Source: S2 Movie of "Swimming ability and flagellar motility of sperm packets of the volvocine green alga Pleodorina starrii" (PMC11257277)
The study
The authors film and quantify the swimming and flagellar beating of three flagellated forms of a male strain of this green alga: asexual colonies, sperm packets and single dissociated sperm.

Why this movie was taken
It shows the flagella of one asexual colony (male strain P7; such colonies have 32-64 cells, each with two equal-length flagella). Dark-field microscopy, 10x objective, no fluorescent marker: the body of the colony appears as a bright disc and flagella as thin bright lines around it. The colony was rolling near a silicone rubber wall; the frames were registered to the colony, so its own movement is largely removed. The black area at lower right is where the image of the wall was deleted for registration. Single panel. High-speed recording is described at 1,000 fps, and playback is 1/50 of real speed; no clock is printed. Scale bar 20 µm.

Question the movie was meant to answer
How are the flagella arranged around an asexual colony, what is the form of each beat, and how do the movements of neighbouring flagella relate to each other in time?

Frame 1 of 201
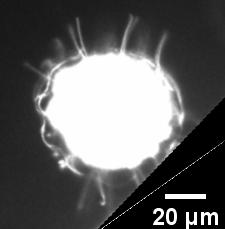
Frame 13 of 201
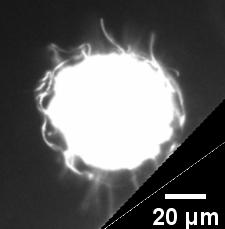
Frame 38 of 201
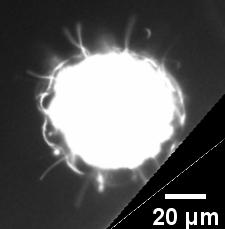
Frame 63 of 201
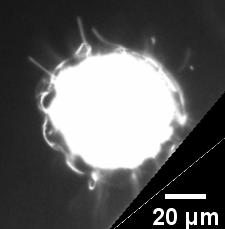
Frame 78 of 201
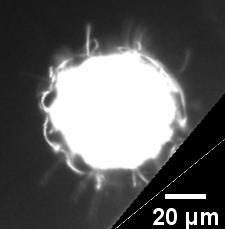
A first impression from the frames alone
Two flagella with an apparent common base keep different beat periods and drift through antiphase and synchrony without locking. Seen: one member repeats about every 30 frames and the other about every 38-41. They are in opposite halves of the beat at frames 78-86, parallel at 121-126 and apart again by 149-155. Known: many biflagellates, including Chlamydomonas, normally lock their two flagella despite different intrinsic rates. Inferred: if the pair is one cell, coupling through the cell base and the fluid is too weak to overcome a mismatch of roughly 30%. This would make the two flagella of one colony cell nearly independent, unlike the simple picture of a cell whose two flagella beat together.

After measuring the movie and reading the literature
Two flagella, one base, different beat rates
In one film of a swimming green-alga colony, two flagella that seem to rise from the same cell beat at about 32 and 25 strokes per second, so for that fifth of a second they fall in and out of step instead of rowing together.

Three things could not be tested: whether the two flagella share a cell (the body is saturated), whether they stay unlocked beyond 0.2 s, and how strongly they are coupled. What follows rests on one pair in one colony.

Each Pleodorina cell carries two flagella. In Chlamydomonas such a pair usually rows in step although its members' natural rates differ by 30-40%; in Volvox carteri the pair is described as perfectly synchronous.

The pair at the upper edge of this colony was not in step. I measured angle against time around the shared base, following its drift. One flagellum passes vertical at frames 30, 60, 90, 120, 151 and 184, the other at 35.5, 77.5, 120, 157.5 and 197.5. Mean periods are 30.8 and 40.5 ms, ratio 1.31, and the ranges do not overlap. They are parallel near frame 1, near antiphase at 77, together at 120, and 0.2 cycle apart by 157. The montage follows each stroke. Swapping identities at 120 would make both change rate at once. A single-frequency wave gives a fixed offset, and registration cannot make two periods. The observation is confirmed.

One cell is likely but unproven. The bases stay within about 0.5-1.8 um on successive beats while moving about 20 pixels, and neighbours are about 17-19 um away. Fixed colonies show close pairs. Against this, the faster flagellum is badly blurred at 151 and 184 while the slower stays sharp, so overlapping cells remain possible, about one in five.

A free sperm, certainly one cell, beats its two flagella at 20.3 and 27.0 ms. This shows that drift within a cell occurs in the species, but in another cell form and only once. A second colony pair was inconclusive.

'Coupling too weak to lock' is an inference. The slip is slower after synchrony (0.20 cycle per beat) than through antiphase (0.40), a hint from four intervals. A temporary drift, known in Chlamydomonas, is not excluded.

The paper uses this movie for symplectic waves. Its kymograph crosses this pair and shows the strokes merging and separating, without comment in the passages I read. It does state that the sperm's flagella did not synchronise. The supplementary trace figures could not be opened. In Gonium, two flagella of one colony cell already had slightly different rates. What is left as new is one timed full slip in an apparent Pleodorina pair: a new case of a known kind.

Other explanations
1. Flagella of two cells overlapping in depth: about 20%. For: late focus divergence, NA 0.4, no cell body seen. Against: bases stay within 0.5-1.8 um laterally although the colony is rolling and the base moves about 20 px (inference: cells at different depths should move apart in projection); both sharp to frame 90.
2. A normally locked cell caught in a temporary drift, as described for Chlamydomonas (PMC3973360). This is compatible with one cell and cannot be excluded with 5-6 beats; about 35%.
3. Identity error: about 5%. A swap at frame 120 would give A 30, 30, 30, 37.5, 40 and B 42, 42.5, 31, 33, so both would change rate at once; even then the first 120 frames keep two periods.
4. Rolling or registration artefact: rejected; it moves both together and cannot make two periods.
5. Metachronal wave: rejected as sole cause; a single-frequency wave gives a fixed offset, not a slip.

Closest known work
Nearest: PMC7616084 (opened, passages). Gonium colony, cis and trans flagella of a single cell measured separately, cis slightly slower, about 15 Hz. Same: unequal rates within one colony cell. Differs: small difference; no phase or slip analysis in the passages read.
PMC3973360 (opened, passages): Chlamydomonas, intrinsic rates differ 30-40%, mostly locked, with slips and drifts. Differs: unicell, breaststroke.
PMC4113993 (opened, passages): Volvox carteri cell's two flagella 'beat in perfect synchrony'; separate cells lock when close, drift when far. Differs: opposite behaviour within the cell.
PMC4528573 (opened, passages): Volvox wave defects, between cells.
PMC11098555 (opened, passages): Chlamydomonas model with 45/65 Hz intrinsic rates kept locked by basal coupling.
PMC7616080 (abstract only): ptx1 mutant antiphase switching.
Left as new: a timed full slip, ratio about 1.3, in one apparent pair of a Pleodorina asexual colony. Two searches for Pleodorina and relatives found no direct report; papers outside the open collection were not searched.

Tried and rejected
- Second (left) pair: lag appeared to grow from about 4 to 9 frames by eye, but peak series give intervals 32, 29, 32, 24, 41 (140 deg), 31, 29, 31, 27, 38 (150) and 31, 29, 31, 28, 37 (160), with flagella mixed. Inconclusive; not counted as a repeat.
- Right-hand V pair: one member blurred, possibly another cell; not counted.
- S4: the first spectral test gave components of about 49 and 37 Hz that match the true periods as harmonics or exactly in one case (37 Hz = 27 ms), with weak peaks; replaced by peak timing and autocorrelation (20-21 and 26-27 ms). Two upper-flagellum signals skipped beats (39-41 ms gaps); base and top-row signals were used.
- S5 opened, not analysed: crowded flagella.
- Duplicate-frame and registration artefacts checked and rejected.
- Supplementary figure images could not be opened.

